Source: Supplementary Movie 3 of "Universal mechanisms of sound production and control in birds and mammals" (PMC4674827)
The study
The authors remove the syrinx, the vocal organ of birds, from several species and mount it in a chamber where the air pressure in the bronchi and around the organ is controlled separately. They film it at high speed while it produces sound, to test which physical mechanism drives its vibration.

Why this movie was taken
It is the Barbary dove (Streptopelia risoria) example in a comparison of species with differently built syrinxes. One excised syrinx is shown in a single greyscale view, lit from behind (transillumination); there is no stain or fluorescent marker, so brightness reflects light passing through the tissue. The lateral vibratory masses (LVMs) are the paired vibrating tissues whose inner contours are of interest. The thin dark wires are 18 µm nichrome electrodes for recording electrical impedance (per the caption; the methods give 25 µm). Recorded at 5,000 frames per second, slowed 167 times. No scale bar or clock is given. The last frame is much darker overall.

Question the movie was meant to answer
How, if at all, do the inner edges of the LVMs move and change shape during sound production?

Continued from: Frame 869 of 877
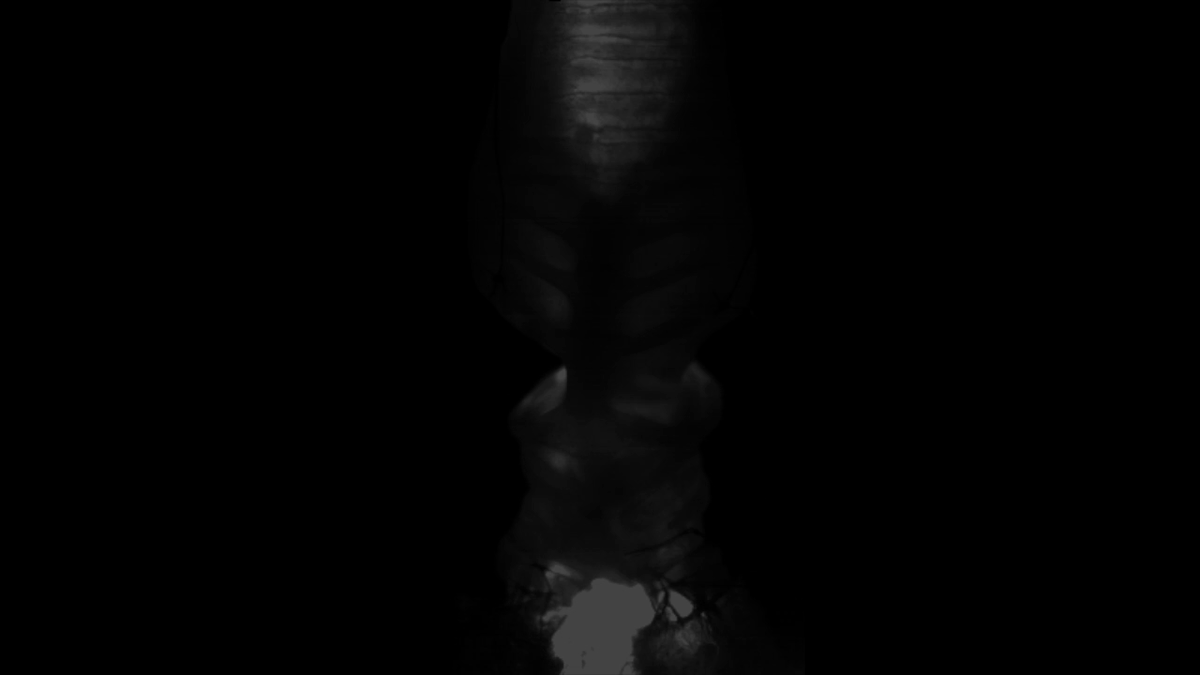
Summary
Bronchial air loads the dove's LVMs and their elasticity restores them, so steady flow can sustain vibration without nerves or active muscle. Times assume each movie frame is one camera frame (0.2 ms). From frames 137 to 199 the syrinx is almost still, creeping outward very slowly, below threshold according to the caption. The creep accelerates to frame 291 as the inner LVM edges part at the bronchial end, and runs without a jump into the first fast event (about 293-309), so the onset looks continuous rather than joined from two clips.

Eleven full waves follow in all, the last cut by the fade. In each, gaps beside the strut open bar by bar toward the trachea in about 1 ms, light reaches the strut from the trachea, and the bronchial-end wall caves in and refills. The rhythm is not steady. The first two waves are about 9 ms apart, but up to about frame 540 the full wave lapses twice (about 349-420 and 437-555), while the bronchial-end wall keeps folding every 3 to 6 ms with the tracheal light steady. From about frame 555 the waves are regular apart from one extra fold near frame 680, and quicken from 8.8 to about 7.2 ms (114 to about 140 Hz).

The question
The inner LVM edges move in a repeating cycle and change shape, parting and then closing from bronchi toward trachea. At frame 427 gaps are brightest at the lower bars; by 429 they have reached the upper bars, and by 431 light forms a V in the trachea as the lower gaps dim and the bronchial end closes. Frames 293-309, 339-355, 559-569, 603-613, 747-757, 823-833 and 859-867 repeat this order. The opening therefore probably alternates between wider caudally and wider cranially, as in vocal folds, supporting flow-driven self-sustained oscillation. In the authors' pigeon movie, where the edges are traced, the same bronchus-to-trachea wave is visible.

The movie answers this clearly for repeated movement, but only partly for contour: the edges are inferred from transmitted light. In the pigeon, light beside the strut rises as the traced edges separate, which supports reading the dove's gaps as openings, but patches further out brighten as the edges close, and lower tracheal light falls while the bronchial part is open. Light alone therefore cannot show full closure or the width of the tracheal end. Without a sound or flow trace, the movie does not prove the sound source.

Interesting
1. The two sides are out of step. In most full collapses the crescent-side waist reaches its deepest point up to about 0.8 ms before the other, while the gaps are stronger on the other side. This could mean unequal tension or mass, or an oblique mount. I am fairly sure of the lag, unsure of its cause. Rotating the mount, filming from the tracheal end and measuring stiffness on each side would test it.

2. The late rhythm of about 114-140 Hz lies well below the coos of related doves (about 0.3-1.4 kHz, PMC5006167). Missing muscle tension is a plausible cause, as are the pressure settings. The quickening might reflect rising bronchial pressure, which nothing here reports. My confidence in the causes is low. Stimulating or pulling on the syringeal muscles while recording sound and pressure would test them.

3. The wall at the bronchial end, below the last cartilage chevron, can collapse without a wave up the LVM edges, in frames 355-410, 450-540 and near 680. It may be a coupled second oscillator or a compliant air store whose phase decides whether the next full wave is launched. I am confident in the extra folds but not in their role. Splinting that wall and checking threshold, regularity and the LVM wave would test it; imaging in situ would show whether surrounding tissue normally limits it.

